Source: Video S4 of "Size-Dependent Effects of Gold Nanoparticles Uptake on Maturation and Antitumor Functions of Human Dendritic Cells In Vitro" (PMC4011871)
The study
The authors grow dendritic cells in culture from blood monocytes of healthy donors and expose them to 10 nm or 50 nm gold nanoparticles, with or without a maturation stimulus such as bacterial lipopolysaccharide (LPS). They examine particle uptake, maturation, calcium signalling and the cells' effects on T cells.

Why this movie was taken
It belongs to the live calcium imaging. These dendritic cells were cultured for 24 h with LPS (100 ng/ml in the methods); the caption mentions no nanoparticles. Cells sit on poly-L-lysine-coated coverslips and are loaded with Fluo-3, a dye that brightens when calcium rises. There is one panel, in false colour; the bar at left runs from black and blue (low signal) through red and orange to yellow and white (high). Scale bar 25 µm. The printed clock runs from about 26 s to about 330 s, roughly one frame per second; some digits are blurred.

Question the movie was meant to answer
How does the calcium signal in individual dendritic cells behave over about five minutes, after 24 h with LPS?

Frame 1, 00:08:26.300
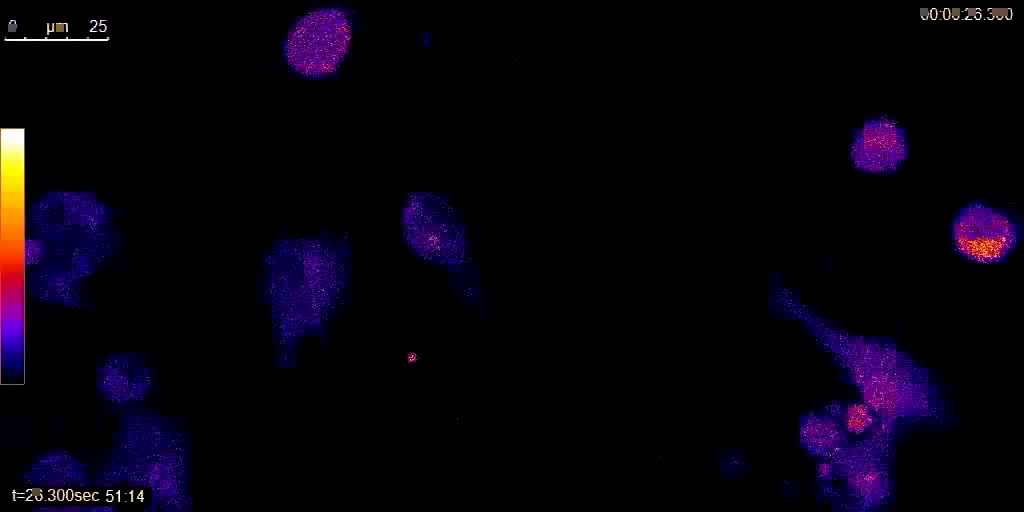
These are human dendritic cells grown from blood monocytes, a day after LPS engaged TLR4 and began pushing them from antigen capture toward T-cell activation. A resting cell holds cytosolic calcium near 100 nM, because SERCA pumps it into the endoplasmic reticulum and plasma-membrane pumps expel it. In dendritic cells generally, IP3 receptors can release that store, and STIM/Orai channels then admit calcium from outside; brief openings give spikes, repeated ones oscillations. Fluo-3 reports the free calcium, so the recording asks whether matured cells stay quiet or fire, and whether they do so together.

At the start most cells look to be at baseline: the spread cells, including one with a long, dendrite-like process, give a low signal. The rounded cells are somewhat brighter, which may reflect thickness or dye loading as much as calcium, since Fluo-3 is not ratiometric. One round cell stands out, with a strong signal in only about half its body. It may be in a calcium rise, but the straight edge could come from line scanning or compression, so I would not call it a subcellular calcium domain yet. The small bright body beside the process-bearing cell is possibly a fragment or a small neighbouring cell. Only time will separate transients from fixed differences.

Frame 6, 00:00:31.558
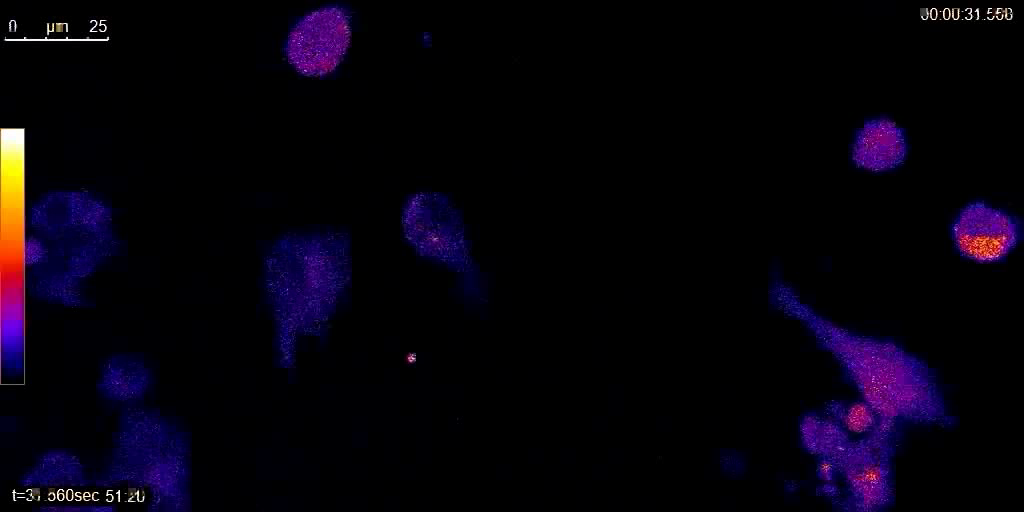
Most of the dendritic cells hold resting calcium over these five seconds, with pumps presumably balancing leak: no cell body shows a spike. The signal does shift between cells. The process-bearing cell's body gains about 30% and its process about half, and the narrow process of a spread cell further away gains too, while a rounded cell loses about 15%. Thin, flat parts gaining as thick, rounded cells lose fits a small settling of focus toward the coverslip better than a shared calcium rise, though a slow rise in the process-bearing cell is not excluded.

The half-bright round cell keeps the same bright region and boundary in every scan, so my line-scanning explanation now looks wrong. Free calcium and mobile dye should even out across such a small cell within seconds. A lasting division therefore suggests a structural one: probably dye held in organelle-rich cytoplasm beside a dimmer nucleus or vacuole, though sustained local calcium entry remains possible.

A small spot in the cell below the process-bearing one strengthens steadily by about 70%, and a smaller spot near it by about 20%. Both could be dye-filled vesicles coming into the same focus; local store release remains possible, and spread through that cell would favour it.

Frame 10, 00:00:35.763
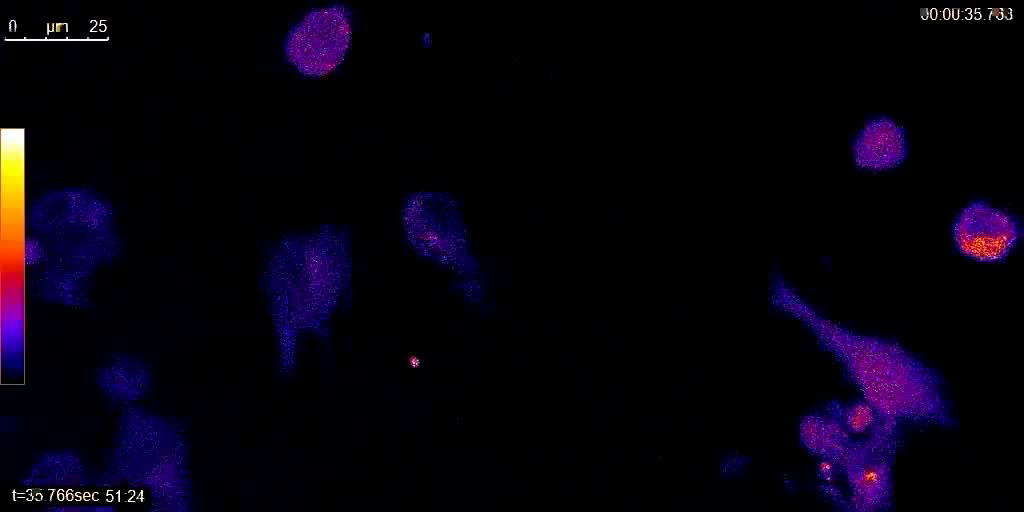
The dendritic cells stay at rest for another four seconds: no cell body rises as a whole. The process-bearing cell's body levels off while its thin process gains about 40% more, as does the thin process of the distant spread cell. Thin parts of separate cells changing together again fits focus settling better than a calcium wave in one of them.

One small exception is the rounded lobe beside the small bright body, which brightens patchily by about a fifth in the last two scans. That could be a brief local calcium rise or scan noise, and only its duration will tell.

The spot in the cell below the process-bearing one persists in place, without spreading. In other cells, a puff from clustered IP3 receptors usually fades within about a second, and a larger release would spread through the cytosol. This therefore now looks more like dye held in a vesicle or other organelle, perhaps a calcium-rich endosome or lysosome, than the start of a spike.

The half-bright round cell is also unchanged. Its dimmer half matches the other round cells, so the bright half probably carries the excess, which favours trapped dye there over my suggestion of a dim nucleus or vacuole. Sustained local entry is not excluded.

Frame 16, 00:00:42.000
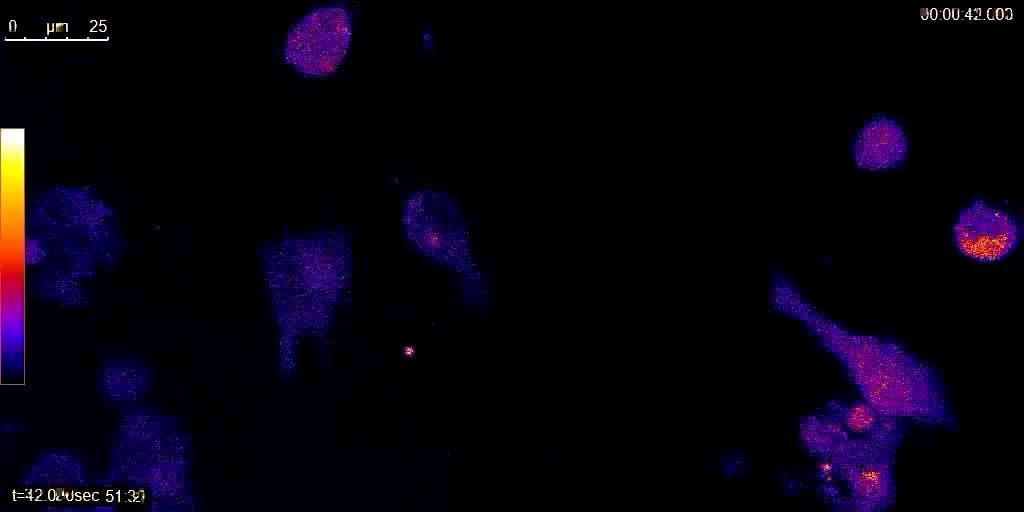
The dendritic cells remain at resting calcium for another six seconds, with no spike and no shared rise among neighbours. The process-bearing cell has levelled off in both body and process, which fits completed focus settling better than the start of a spike. Some rounded cells lose a further several per cent.

The lobe beside the small bright body loses its extra signal within two or three seconds. That is the duration of a small local calcium rise, but the change was only about a fifth and did not spread into the adjoining cytoplasm, so I would not call it an event.

The spot in the cell below has now lasted about ten seconds in one place, and the surrounding cytoplasm does not brighten as it would if released calcium were spreading. That further favours dye in an organelle, or a cluster of them. The half-bright round cell also keeps its division, which fits trapped dye better than a transient.

So far, a day of LPS has not left these cells firing continuously, though sixteen seconds is too short to exclude infrequent spikes.

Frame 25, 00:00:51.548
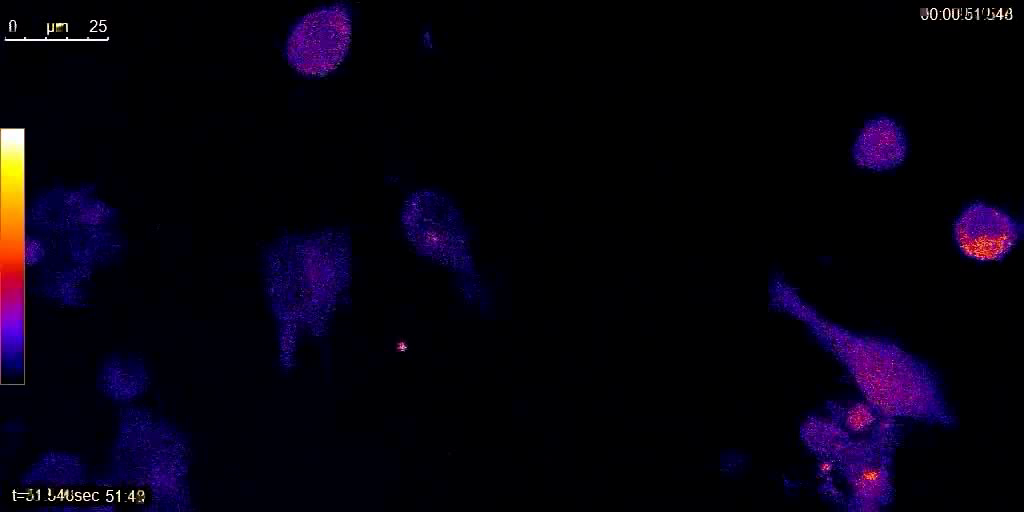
The dendritic cells stay at resting calcium for nearly ten more seconds, so pump and leak still appear balanced. The process-bearing cell's body wavers by a few per cent and ends where it began, and its process is level, so the plateau reached in the first ten seconds holds and no spike follows. The rounded cells keep losing a little, 5–10% here, which could be dye bleaching or loss, or a slow fall in calcium.

One spread cell further away keeps a stronger narrow process than at the start, but its body does not follow, so this is probably still the earlier focus change.

The bright spot below the process-bearing cell has lasted about twenty seconds, and the half-bright round cell keeps its division; both still fit trapped dye better than calcium release.

A bright particle lying free between cells drifts about 2 µm. It is probably a dye-bearing fragment or vesicle, and its brightness cannot be read as cell signalling.

About twenty-five seconds now pass without a clear transient, which makes rapid, widespread oscillation unlikely, but not slow spiking.

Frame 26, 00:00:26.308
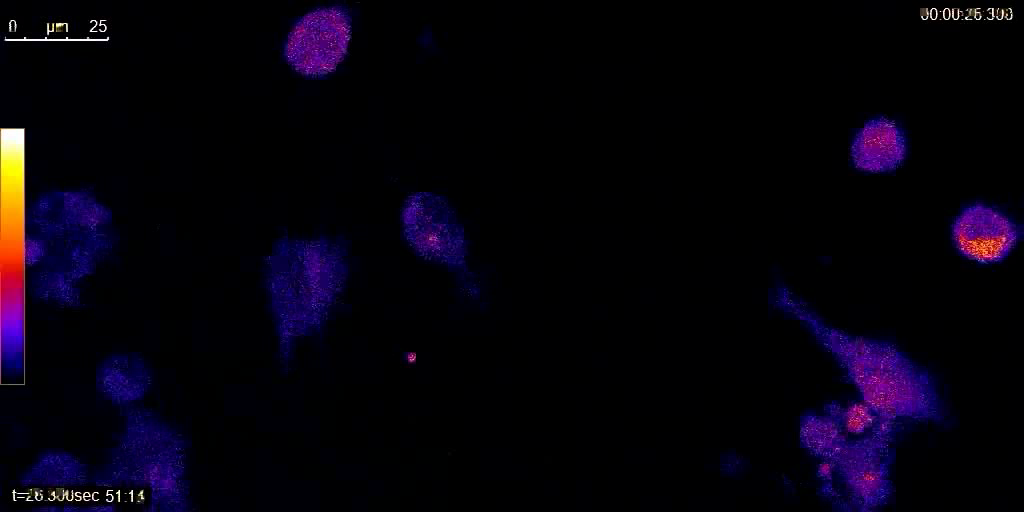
The dendritic cells have not moved on in time: the clock steps back from 51.5 s to 26.3 s, and the same cell shapes and signals return, so this is the opening of the recording again. Nothing here is a calcium recovery or a fall, and it adds no observation time.

It does allow a direct comparison across 25 seconds, and the two ends differ. At the opening, rounded cells are brighter: the plain round cell loses about 30% by 51.5 s and the large oval cell about 15%. The process-bearing cell goes the other way: its body gains about 30%, and its process more than doubles. Other thin cell margins gain too, while broad spread bodies hardly change. Opposite changes in thick and thin cells fit focus settling toward the coverslip, with some bleaching or dye loss in the round cells, better than pumps failing or calcium rising everywhere. Compression no longer explains the weak process, because it is equally weak both times this moment is shown.

The half-bright cell has its division at both times, again fitting retained dye. The spot below the process-bearing cell is already present here, only weaker, so it probably came into focus rather than arising anew. The free particle differs by nearly 4 µm between the two times, consistent with passive drift.

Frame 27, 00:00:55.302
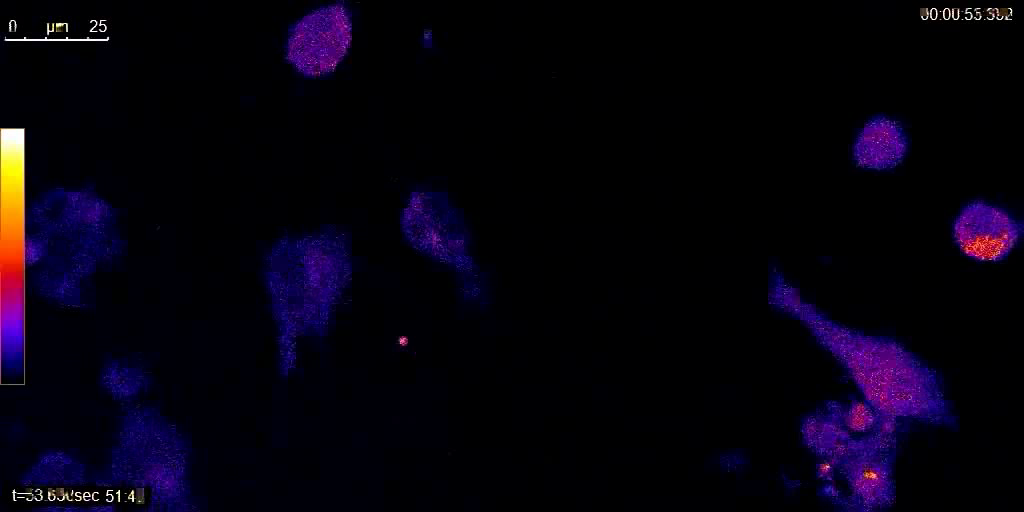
The dendritic cells stay at resting calcium as the recording resumes at about 53.6 s (some digits are blurred), some 27 seconds after its opening. Against the last scan before the repeated opening, no cell body rises as a whole, and neighbours share no spike.

The differences from the opening are the same as before the repeat. Round cells are dimmer, while the process-bearing cell keeps its stronger body and its fuller process. As both had changed within the first ten seconds, with thin margins gaining and rounded cells losing, a small focus change remains likelier than calcium.

The half-bright round cell's strong region is about 7% weaker than at the start, and its edge is curved. A curved edge suits a compartment or organelle-rich zone better than a scan artefact, and the modest loss could be bleaching or slowly falling calcium.

Below the process-bearing cell, the persistent spot and a smaller one nearby are stronger than at the opening. Both stay compact without much change in the cytoplasm around them, so dye-filled vesicles, perhaps endolysosomes, remain likelier than store release. The central oval cell keeps its small spot, slightly weaker but in the same place.

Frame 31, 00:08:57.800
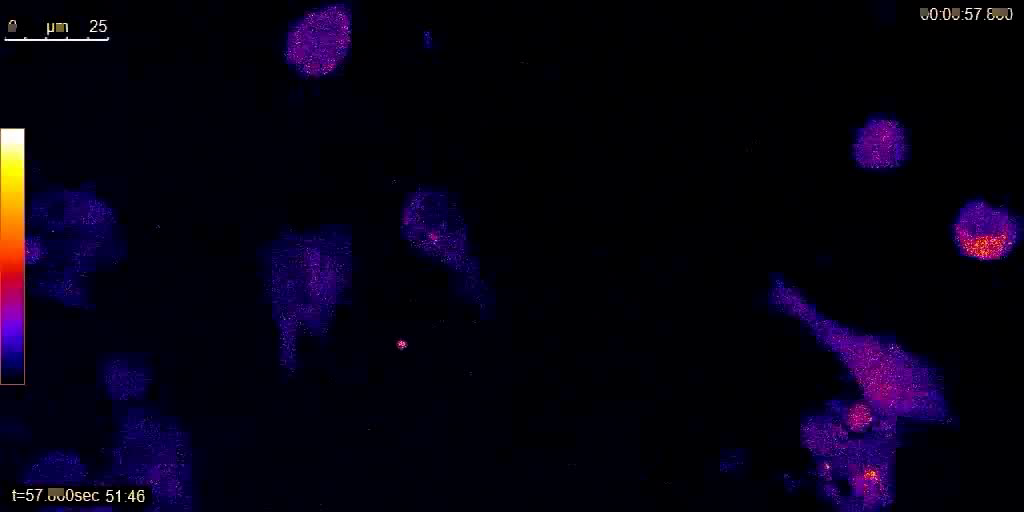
The dendritic cells stay at resting calcium for about four more seconds, with no spike in any cell body and no rise shared between neighbours. The faintly labelled spread cells keep their level, so their leak and pump fluxes still look balanced.

The small spot in the central oval cell stays in place. It sits beside a dimmer rounded area, probably the nucleus or a large vacuole, which suits a vesicle in the perinuclear cytoplasm.

The half-bright round cell does not regain signal: its strong region ends about 4% lower, and its dimmer half also slips slightly. The step is small, but it continues the slow loss seen since the opening, in both halves together. Bleaching, dye loss or slowly falling calcium could each do that. The division itself persists, still favouring retained dye.

Below the process-bearing cell, the larger compact spot is steady within its noise and the smaller one ends weaker, without any change in the cytoplasm around them, again more like dye-filled organelles than calcium release.

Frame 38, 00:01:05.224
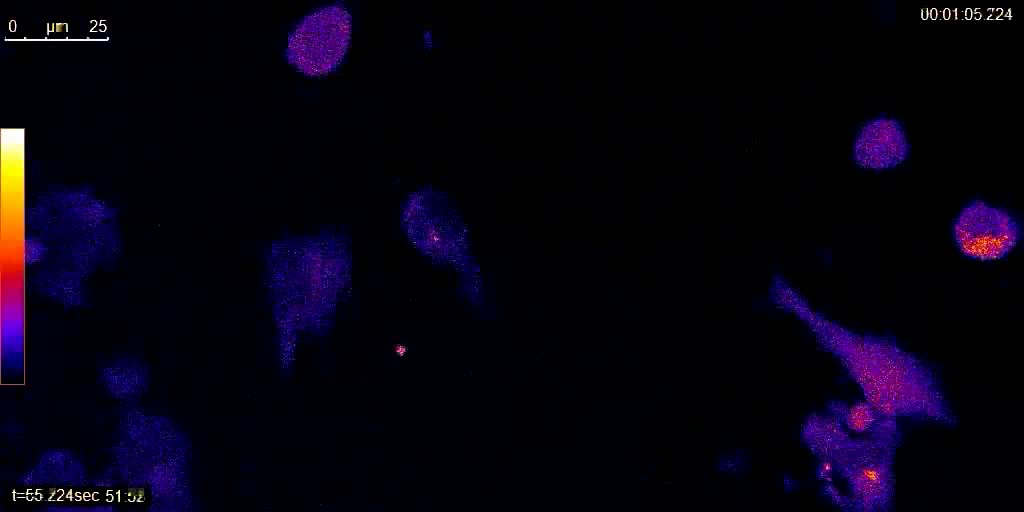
The dendritic cells hold resting calcium for another seven seconds (the earlier 8:57 label is a blurred 57.8 s). No cell body rises, and neighbours share no spike. About 39 seconds of recording now contain no clear transient. Calcium oscillations in other immune cells often have periods of tens of seconds to minutes, so slow or rare spiking remains possible.

The fixed differences are still fixed. The half-bright round cell keeps its division, and the spots below the process-bearing cell stay compact with no spread into the surrounding cytoplasm, again favouring retained dye. The spread cell with the narrow process keeps a slightly stronger central strip, probably thicker cytoplasm, and its process does not brighten further.

In the central oval cell, the small spot weakens and returns in the same place within a few seconds, which fits a vesicle near the focal plane, or scan noise, better than repeated calcium puffs. The free particle drifts another 1–2 µm, while the attached cells stay put.

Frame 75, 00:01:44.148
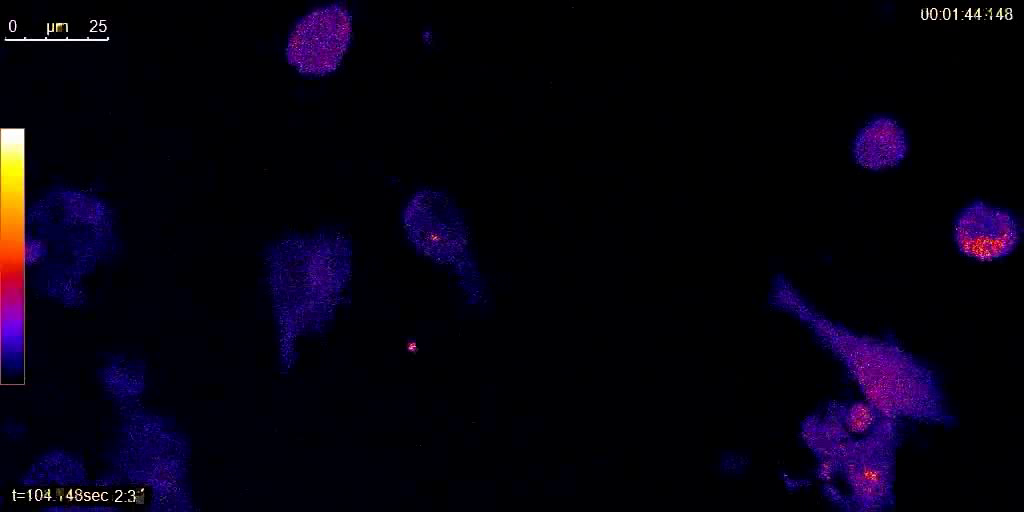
The dendritic cells keep cytosolic calcium near rest for another 39 seconds, about 78 seconds since the opening. At one scan per second, no cell shows a brief spike, no wave runs along the long process and no rise is shared between neighbours.

Two slow trends do stand out from the flicker. The process-bearing cell and the half-bright round cell each lose roughly a tenth, steadily, while the faint spread cells hold their level. Uniform bleaching should take the same fraction from every cell, so dye loss or slowly falling calcium in the brighter cells may contribute. The cytoplasm of the cell below the process-bearing one goes the other way from about 90 s, gaining some 15%. That is small and slow; a weak calcium rise, thickening or a change of focus would all fit.

The small body beside the process-bearing cell stays brighter and does not share that cell's decline, with a dark rim around it. It is probably a separate fragment or small cell, or perhaps engulfed material, with no free exchange of dye. The smaller compact spot nearby weakens by the end, without any spread, again fitting a vesicle changing focus.

The free particle moves about 5 µm one way and then back, which suggests wandering or loose tethering more than the steady passive drift I described.

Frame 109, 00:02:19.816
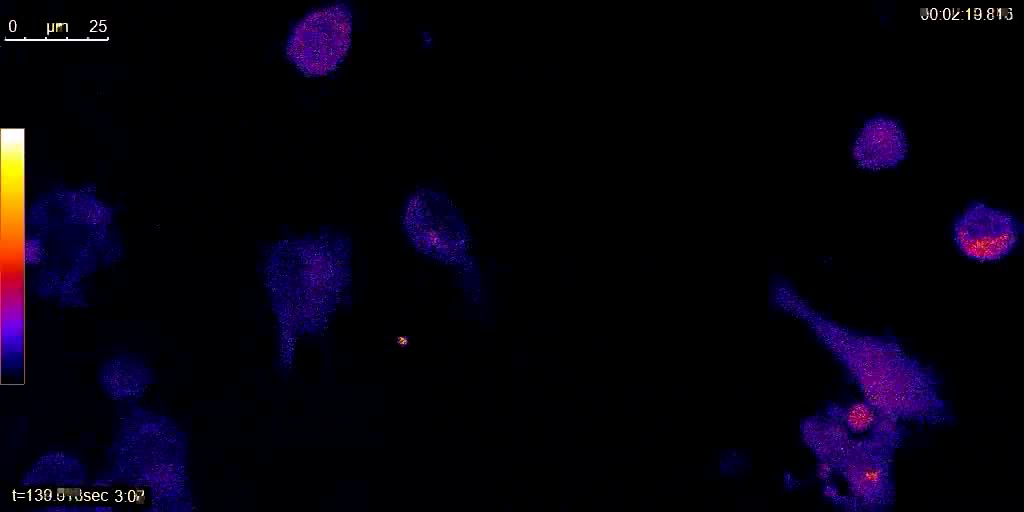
One dendritic cell now fires a clear calcium transient, the first in this recording. The large smooth oval cell, lying beyond the central oval cell, begins to brighten at about 107 s, reaches about 2.4 times its earlier signal by 112 s, stays high until about 124 s, then falls with a time constant near 7 s, to about its starting level by 140 s. Its outline holds and no other cell jumps with it, so a focus or laser change is unlikely.

A rise over about 4 s, a plateau and a slower fall fit store release, probably through IP3 receptors, followed by clearance by SERCA and plasma-membrane pumps. Orai entry could prolong the high phase, but Fluo-3 cannot separate the sources. All parts of this 19 µm cell climb within the same few scans, so no origin or wavefront is resolved; a wave would have to cross it within a second or two.

The cell below the process-bearing one holds its slow 15% swell until about 128 s, then declines. It began before the oval cell fired, so it was not a response to it, and is too small to call a second transient. The process-bearing cell only dims. The event therefore looks internally generated rather than a shared stimulus. One transient does not establish oscillation; a repeat in this cell would.

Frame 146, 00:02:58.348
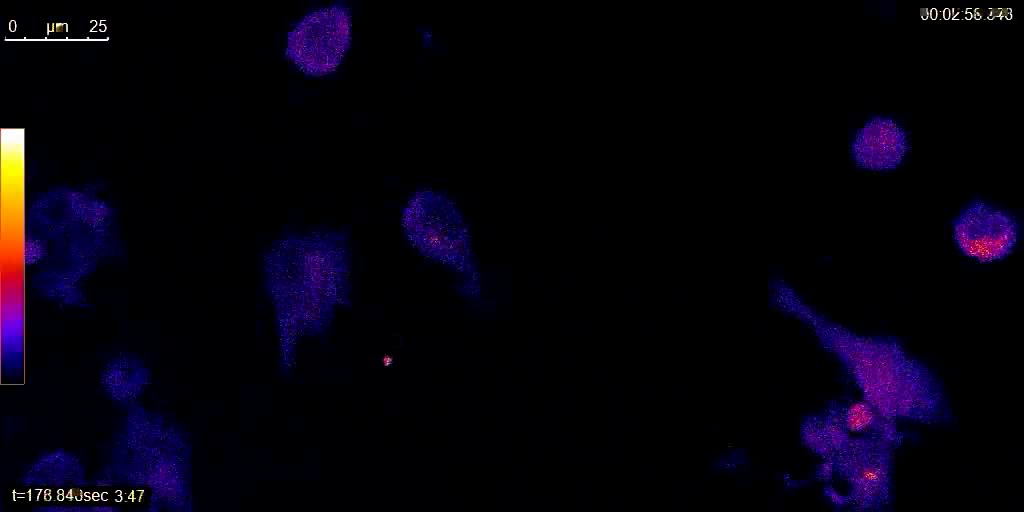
The dendritic cell that fired has recovered and stays quiet, with no second rise in any scan. Its signal does not stop at the old baseline but settles about a quarter below it, while the neighbouring round cells lose only about a tenth over the same time. Pumps left activated by the calcium load could hold cytosolic calcium lower for a while; faster bleaching of bright, calcium-bound dye, or dye loss, would look the same. About 55 s have passed since it began to fall. In other cells, calcium inhibition of IP3 receptors and slow store refilling set such silent gaps. Here, a single isolated event fits equally well.

No neighbour shows a delayed response. The process-bearing cell declines slightly along its length, and the swell in the cell below it has faded to under its starting level, so nothing suggests that the transient spread by a released signal such as ATP. A dark gap begins to open between these two cells, with a thin tongue of the lower cell's margin beside it, a small shape change without a calcium rise. The half-bright cell and the larger compact spot stay fixed, while the smaller spot has almost faded.

The free particle ends about 6 µm away, so the loose tethering I suggested now looks less likely than free wandering.

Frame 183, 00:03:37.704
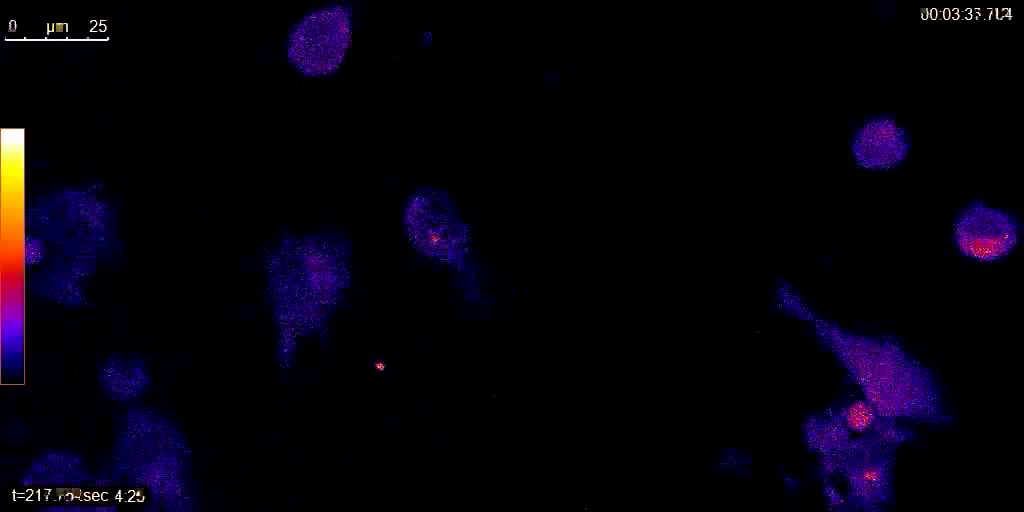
The dendritic cells stay near resting calcium for another 39 seconds, and the cell that fired gives no second transient. About 95 s after it began to fall, the large oval cell is still at its recovered level, so a regular rhythm would need a period longer than that. An isolated event now looks more likely than oscillation, though slow spiking is still possible. No other cell rises as a whole in any scan, so a little over three minutes hold one broad transient in one cell.

The process-bearing cell ends roughly a tenth dimmer, with the half-bright cell down by less, while the faint spread cells hardly change. A loss confined to the brighter cells is not what uniform bleaching predicts, so dye loss or slowly falling calcium may add to it. The dark gap between the process-bearing cell and the cell below widens, leaving the tongue of the lower cell's margin standing clear, some 9 µm long.

In the half-bright cell, the strong region now reads as a crescent beside a dimmer rounded area with a thin rim. I may have set aside the nucleus or vacuole too readily: dye-rich organelles crowded against one would give this pattern. The larger compact spot persists, and the small dark-rimmed body is slightly brighter while its neighbours fade, so it is likely a separate compartment.

